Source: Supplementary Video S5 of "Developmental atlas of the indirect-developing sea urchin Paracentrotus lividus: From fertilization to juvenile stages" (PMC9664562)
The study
The authors describe and stage the development of the sea urchin P. lividus from fertilization to juvenile, using light microscopy of live specimens and confocal microscopy of fixed ones. Cultures were kept at 18°C.

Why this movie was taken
It belongs to the description of adult structures that form in the larva outside the adult rudiment. One of these is the pedicellaria, a small appendage with three calcified jaws on a stem, used in echinoids to protect the animal. The movie shows one pedicellaria on the aboral surface of an untreated 8-arm pluteus larva (the larval stage reached from about 15 days after fertilization). It is a single transmitted-light view with no fluorescent marker; the colours are not from a label. The paper describes red-pigmented cells in the larval ectoderm, which it says belong to the larval immune system. Frame interval, total duration and scale are not stated, and no clock or scale bar is printed.

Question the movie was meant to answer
Does the pedicellaria show any activity of its own while still on the larva, and if so, what do its jaws do?

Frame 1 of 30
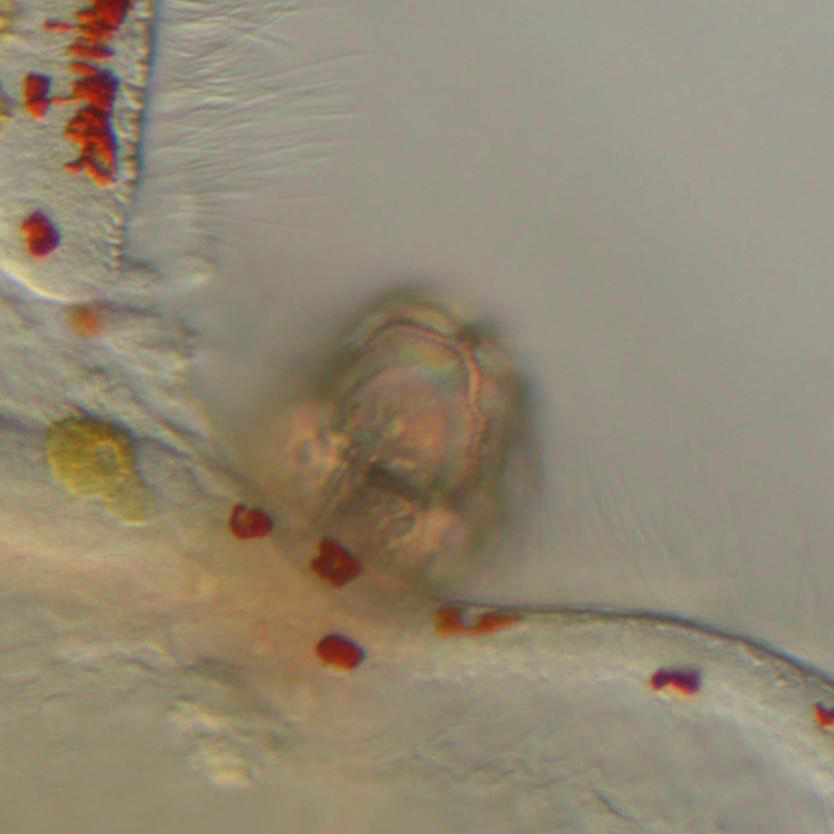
This pedicellaria is an adult defensive organ built early, on the aboral body wall of a larva that still swims and feeds with cilia, such as those fringing the neighbouring ectoderm. Three calcite jaws, each clothed in soft tissue, form the head on a stem. In adult sea urchins, adductor muscles linking the jaws pull them shut, abductors on their outer side reopen them, and touch or chemicals sensed by ciliated cells can trigger the closure [PMC12193733]. Whether the larval organ can already work its jaws is what the movie tests: jaws that open and close on an otherwise steady larva would show that the moving parts function, though not that the sensory trigger does, whereas drift or ciliary beating would move the head as a whole.

Here the jaws appear closed or nearly so. The head is a compact dome, and a finely scalloped line curving over its tip and down one side is probably where the jaw margins meet. The textured material lower in the head may be skeleton and muscle at the jaw bases, and the stem is mostly hidden or foreshortened. Pigment cells, attributed to larval immunity, lie in the ectoderm around the base, but none is evident in the head. One frame cannot tell active clamping from rest.

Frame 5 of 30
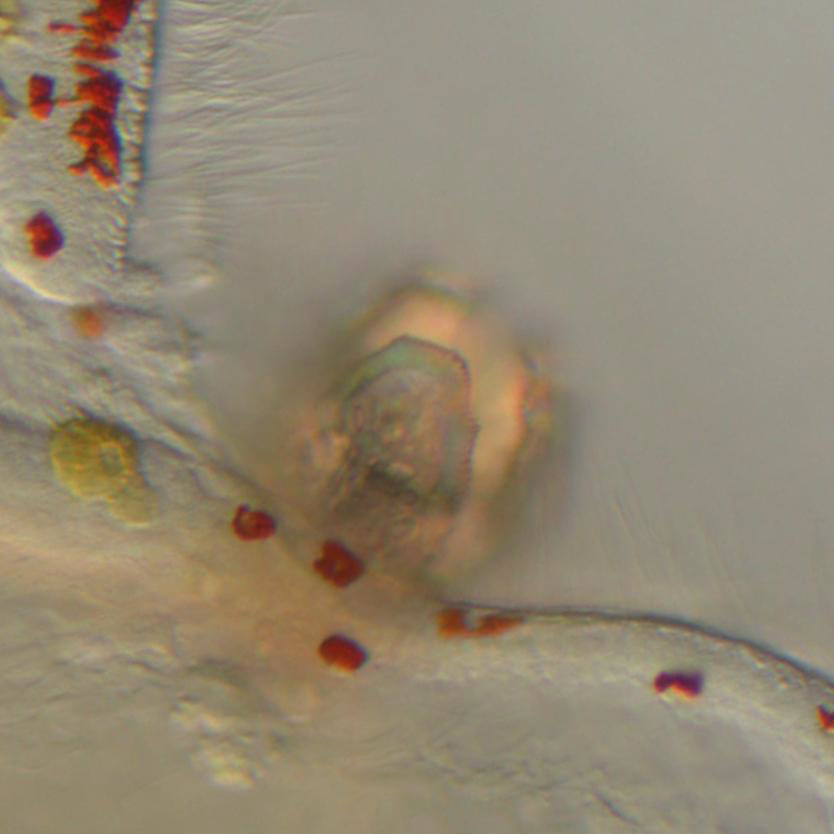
The pedicellaria opens its jaws, so this larval organ can already move by its own effort. The head stays closed at first, then a slit appears along the scalloped line and quickly widens into a broad gap between the near jaw and those behind and beside it. That supports the earlier reading of the line as the seam where jaw margins meet: the near jaw now shows a free, finely toothed edge, while the opposing side swings outward and blurs as it leaves focus. The textured material stays with the near jaw, so at least part of it probably belongs to that jaw's base.

The pigment cells and body wall barely shift, which argues against drift or ciliary beating as the cause. Most likely the abductors contract while the adductors relax, pivoting the jaws at their bases, although elastic recoil of stretched tissue could help. Nothing is seen touching the head, so the opening may be spontaneous, but an unseen stimulus cannot be excluded.

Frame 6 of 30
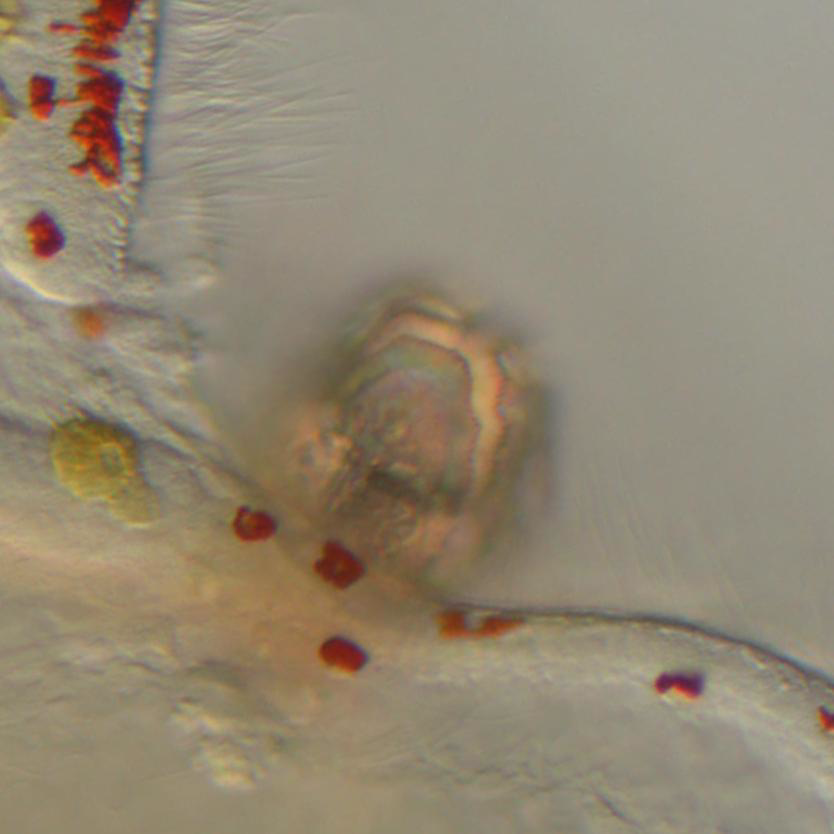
The pedicellaria reverses the stroke and begins to close, so the larval organ can drive its jaws both ways. The broad gap shrinks to a narrow, still open slit as the opposing jaws swing inward, and their margins come back toward focus, running nearly parallel to the toothed edge of the near jaw. That fit is what a grasping organ needs, with matching edges meeting along their length.

The near jaw's outline hardly shifts, so the visible travel belongs mainly to its partners, although a tilt of the near jaw toward or away from the viewer would be hard to see. The pigment cells and body wall stay put, again pointing to movement within the head. The adductors linking the jaws are probably contracting as the abductors relax; elastic recoil could contribute. No prey or debris is visible between the jaws, so nothing in view explains the reversal.

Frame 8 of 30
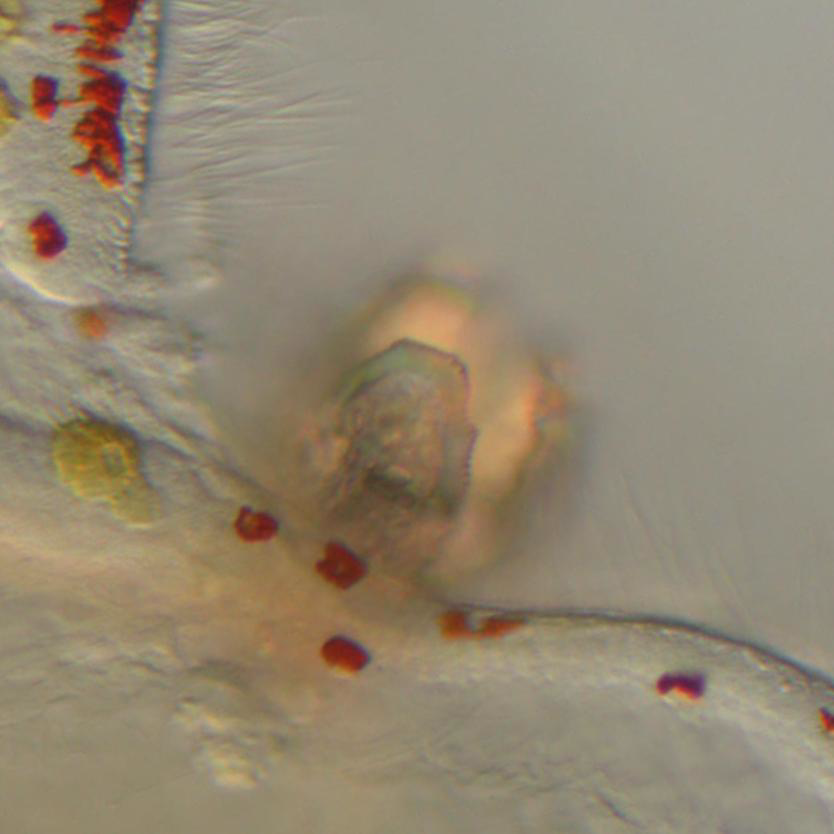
The pedicellaria reopens its jaws before the sampled frames show them fully shut, so the last closure was a partial stroke within a repeated movement. The slit widens steadily into a broad gap as the two partner jaws swing outward and blur out of focus. A paler break between them now fits a three-part head spreading apart.

The near jaw takes part too: its toothed edge draws back slightly from its partners, and its outline narrows and sharpens, probably as it tilts. This qualifies the earlier view that nearly all the travel belongs to the other jaws. The pigment cells beside the base barely move.

A single recoil of stretched tissue could not by itself produce open, partly closed, then open again. Alternating abductor and adductor contraction is more likely, perhaps paced by local nerves, though no nerve or muscle activity is visible here. In adult urchins, gaping jaws are poised to snap on contact, but nothing is seen touching these.

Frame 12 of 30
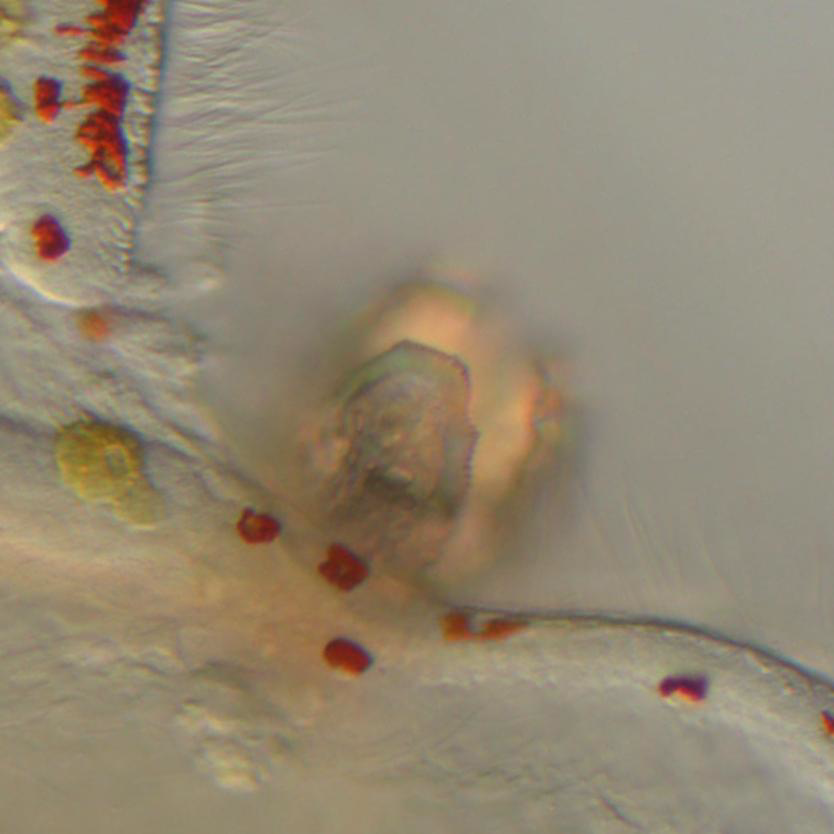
The pedicellaria interrupts its gape with a brief, partial closing movement, so even its open posture is not still. The jaws stay wide apart at first, then the partner jaws swing inward together in a single step, narrowing the gap by roughly a fifth at the tip and a quarter along the side, and in the next step they swing back to nearly their former spread. The toothed edge of the near jaw and the pigment cells hardly move relative to each other, so this is jaw action and not drift of the larva, which carries head and body wall along together.

The dip is a smaller version of the earlier partial closure: both reverse before the jaws meet. A short burst of adductor contraction against sustained abductor tone would produce it, and so would a momentary lapse in that tone followed by its return; no muscle activity is visible to separate them. Tissue simply resting in the open position would not be expected to dip and recover unless something acted on it. In adult urchins a held gape leaves the adductors ready to snap on contact, but nothing is seen entering these jaws, so the dip looks spontaneous and that readiness is untested here.

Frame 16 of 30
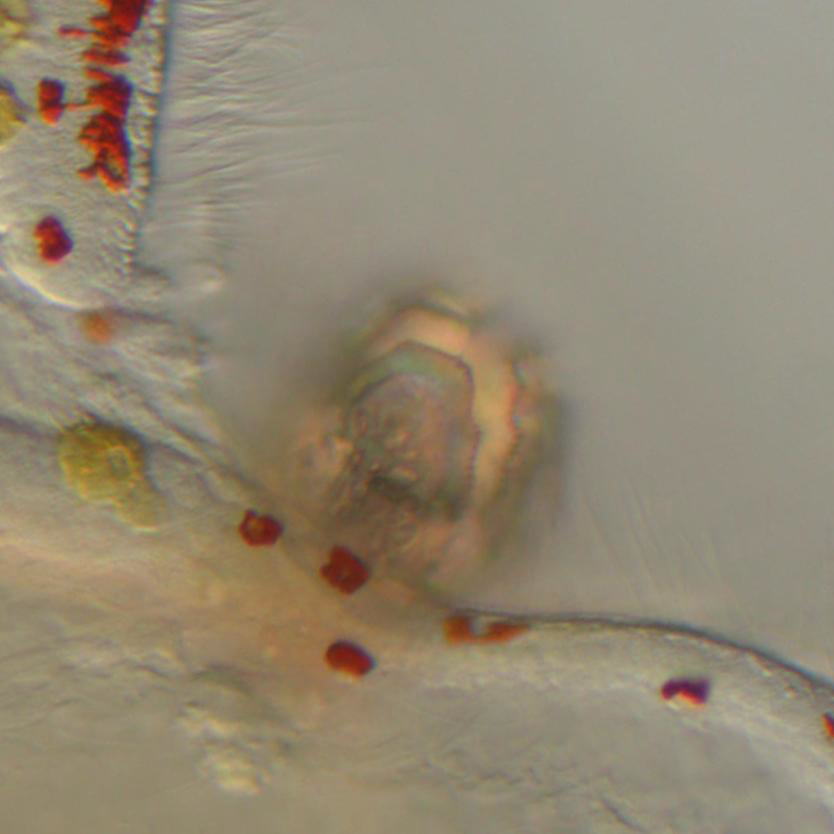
The pedicellaria ends its gape and eases its jaws toward closure, this time slowly and without reversing. The jaws hold for one more step, then both partner jaws come inward over the next three, narrowing the gap at the tip and along the side by roughly a third or more, to a band that is still clearly open. The inward steps become smaller toward the end. If the frames are evenly spaced, this is about a third of the speed of the earlier closing stroke, which covered a similar or greater distance in a single step, so closing speed varies and the organ can probably grade it.

As the side partner returns toward focus, its margin shows fine teeth facing those of the near jaw, strengthening the case for matched gripping edges. The near jaw and the pigment cells at the base hardly move.

A slow closure could reflect weak adductor contraction, or fading abductor tone that lets stretched tissue draw the jaws in; the slowing toward the end fits either. It is unlike the rapid snap adult pedicellariae make on contact, and nothing is seen touching the jaws.

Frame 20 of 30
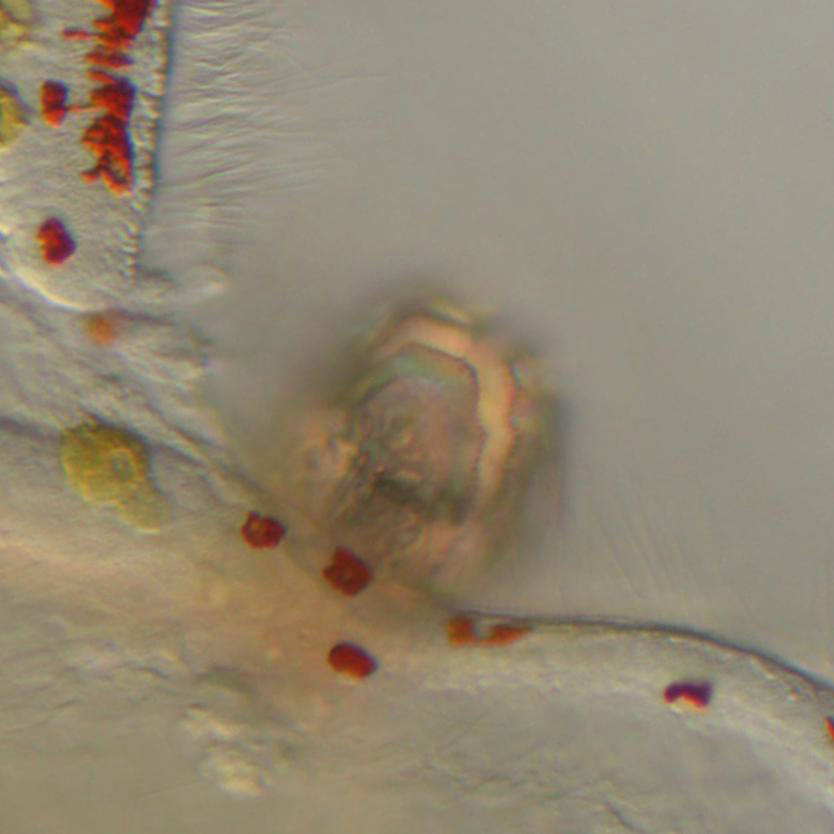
The pedicellaria keeps easing its jaws together, now so slowly that it almost holds a half-open posture. The gap narrows a little more at the tip and along the side, yet a clear band still separates the toothed edges. The pigment cells and body wall shift slightly with the head, but that shared movement cannot account for the narrowing: measured against them, the partner jaws come inward and the near jaw seems to lean slightly toward them.

The absence of a snap suggests that the adductors are not strongly activated. Fading abductor tone, with stretched tissue drawing the jaws in, would give such a slow, small movement; weak adductor contraction balanced against the abductors would look the same. If the jaws are relaxing, their resting position may be partly closed, which would make the earlier wide gape more likely to have been actively held. That remains a guess, because muscle activity is not visible and nothing is seen touching the jaws.

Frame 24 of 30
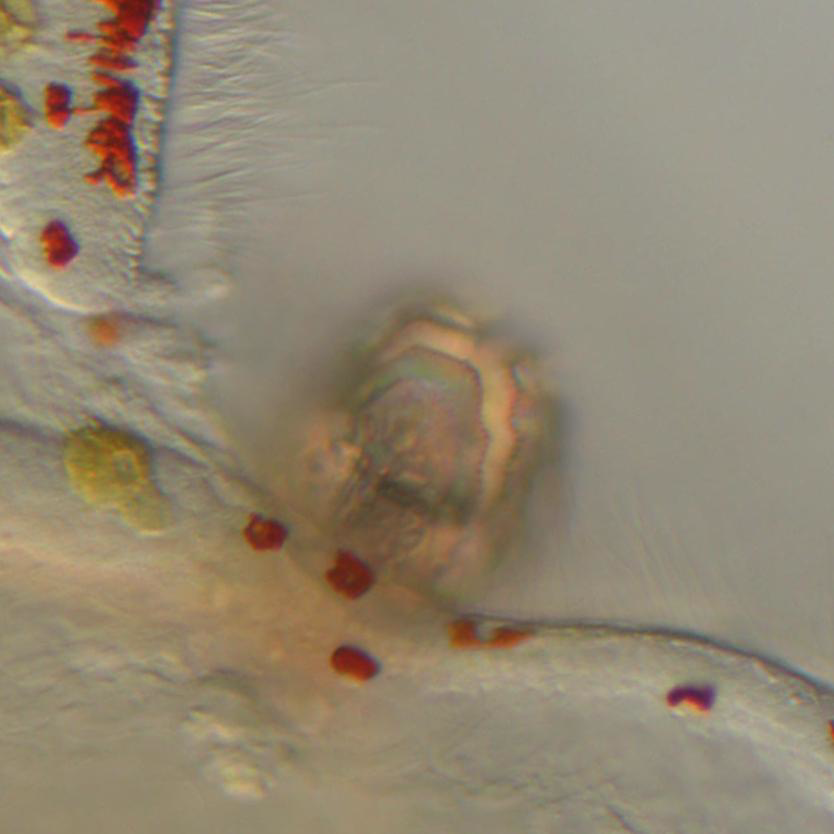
The pedicellaria all but settles into its half-open posture, with only a trace of further closing. The band between the toothed edges narrows by about a tenth, at the tip as well as along the side, while the head, pigment cells and body wall share a tiny shift that is not jaw action. What narrowing remains is shared, the near jaw leaning a little toward its partners and they toward it, so no single jaw clearly accounts for it.

A closure that slows this way and levels off before the edges meet fits jaws approaching a balance of forces, with weak adductor pull or tissue elasticity opposed by residual abductor tone. That modestly supports the guess that the resting position is partly open, but a low-level active hold would look the same. The jaws still do not snap and nothing is seen touching them, so the movie so far shows self-driven opening and closing, not a response to contact.

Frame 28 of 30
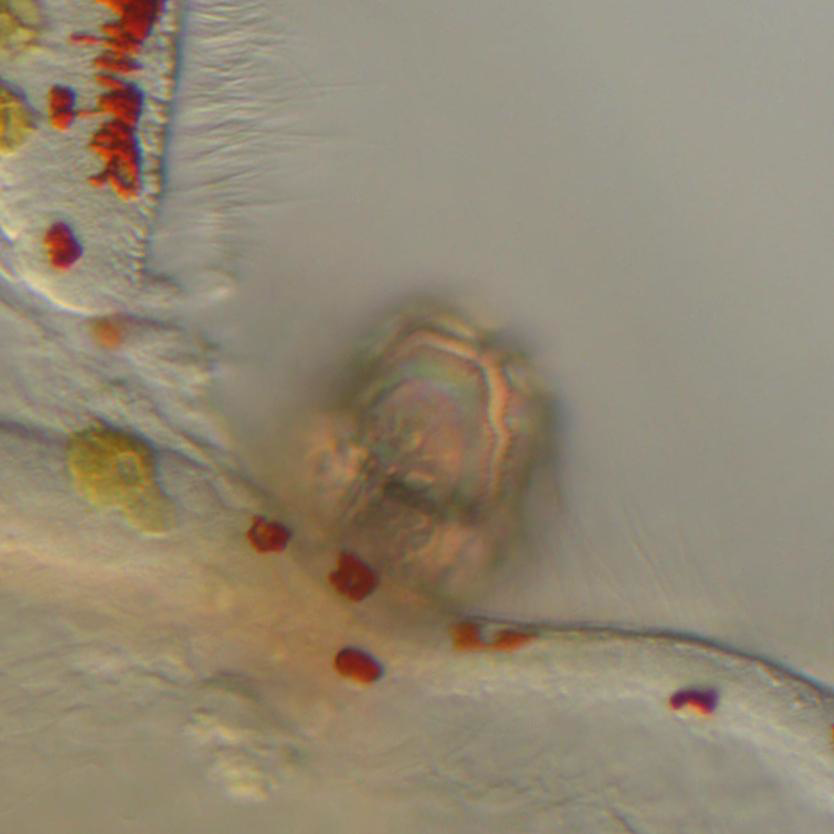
The pedicellaria breaks its half-open pause with a fresh closing stroke. The jaws barely change for most of the interval, then in the last step the band between them shrinks to a narrow slit, at the tip and along the side together. The edges converge from both sides: the partner jaws swing inward while the near jaw advances, its changed inner contours suggesting a tilt as well. The pigment cells barely move, so this is again jaw action.

Tissue settling passively toward balance should slow down, not suddenly speed up. A burst of adductor contraction is therefore the likeliest cause, although an abrupt loss of abductor tone could contribute. The half-open posture was thus a pause, and the earlier guess that it was the resting position is weakened.

A slit remains, so full closure is not yet shown. Nothing is seen touching the jaws, which fits spontaneous activity, though an unseen trigger remains possible.

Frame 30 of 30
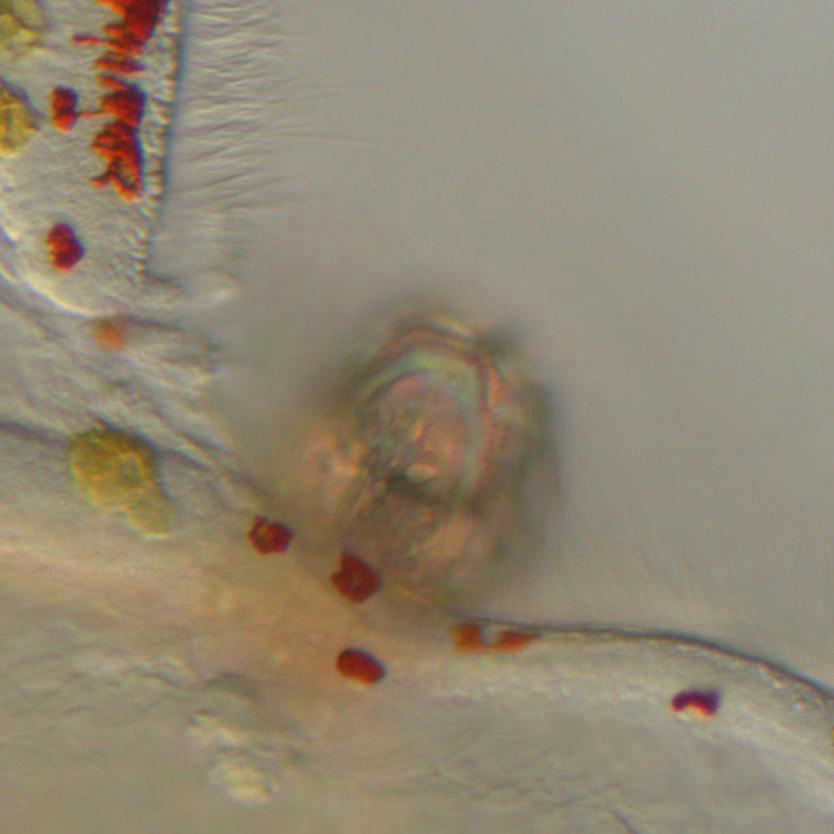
The pedicellaria carries the closing stroke through until its jaws meet, or nearly so. The slit thins over both steps, and by the end the fine teeth of the near jaw and its side partner lie against each other as a single beaded seam, with only a hairline left toward the tip. This resembles the scalloped line of the opening posture, supporting its reading as closed jaws. Whether the teeth truly interlock or merely overlap in this view cannot be told.

The last part of the stroke is gentler than its start, as expected when adductors draw the jaws into contact. The near jaw's inner contours keep shifting, consistent with continued tilting, while the pigment cells barely move.

Across the movie, then, this larval organ opens, pauses and recloses its jaws at varying speeds. Opposed muscles that already work before metamorphosis are the simplest explanation, perhaps under local nervous control, although one muscle set pulling against elastic tissue is not excluded. With no contact seen, the activity looks spontaneous; its defensive snap remains untested.

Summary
The pedicellaria is a grasping organ whose three calcite jaws pivot on a stem. In adult urchins, adductor muscles close such jaws, abductors open them, and local nerves can control both. In this larva, the organ already moves its jaws while the body wall around it only drifts slowly. The jaws start closed or nearly so (frame 1), gape widely by frame 5, swing partly shut at frame 6, and reopen by frame 8. They hold the gape until about frame 13, broken by a brief partial closure at frame 11 that is nearly undone by frame 12. They then ease inward through frame 16, slow further by frame 20 and almost settle half open until frame 27. A renewed stroke narrows the gap to a slit at frame 28, and the toothed margins meet, or nearly meet, by frame 30. This repeated, reversible movement is most simply explained by opposed muscles that already work before metamorphosis, perhaps under local nervous control. Neither muscle nor nerve activity is visible, and one muscle set working against elastic tissue is not excluded. Real durations are unknown.

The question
Yes: the pedicellaria moves while still on the larva. Its jaws open, partly close, reopen, dip inward once during the gape, ease to a half-open pause and finally close. Frames 1 to 8 show the first reversals, frames 8 to 13 the gape with its dip at frame 11, frames 13 to 27 the slow narrowing and pause, and frames 28 to 30 the final closure. The jaws change spacing relative to one another while the nearby pigment cells share only a slow, steady drift, so larval movement cannot explain it. The movie answers clearly that the jaws move and what they do. It answers only partly whether the activity is spontaneous: nothing is seen touching the head, but an unseen stimulus remains possible. Defensive grasping is not tested, and one animal cannot show how common this is.

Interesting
The jaws close at different speeds: quickly at frames 6, 11 and 28, slowly from frames 13 to 20. Adductor drive may be graded, fast and slow fibres may both be present, or the slow closure may be relaxation of the abductors. I am fairly confident of the difference, because the larva's own drift per frame shows no jump at the fast steps large enough to suggest missing time, but unsure of its cause. Timed high-speed imaging, calcium imaging and muscle staining could test it.

The jaws twice begin to close and reverse before meeting, at frames 6 and 11, the second time by only about a quarter of the gape or less. Brief adductor bursts against a held gape would do this, as would lapses of abductor tone; my confidence in either is low. They then pause half open around frames 20 to 27, which could be a balance of passive tissue forces or an active hold; the later stroke weakens the idea of a final resting posture. Relaxing the muscles with magnesium chloride would reveal the passive position.

The near jaw and its partners move together in the final closure, without visible contact. A local circuit may coordinate them, which I consider plausible but unproven. Nerve staining, recording from detached pedicellariae and controlled touch could separate local rhythm, larval input and reflex.

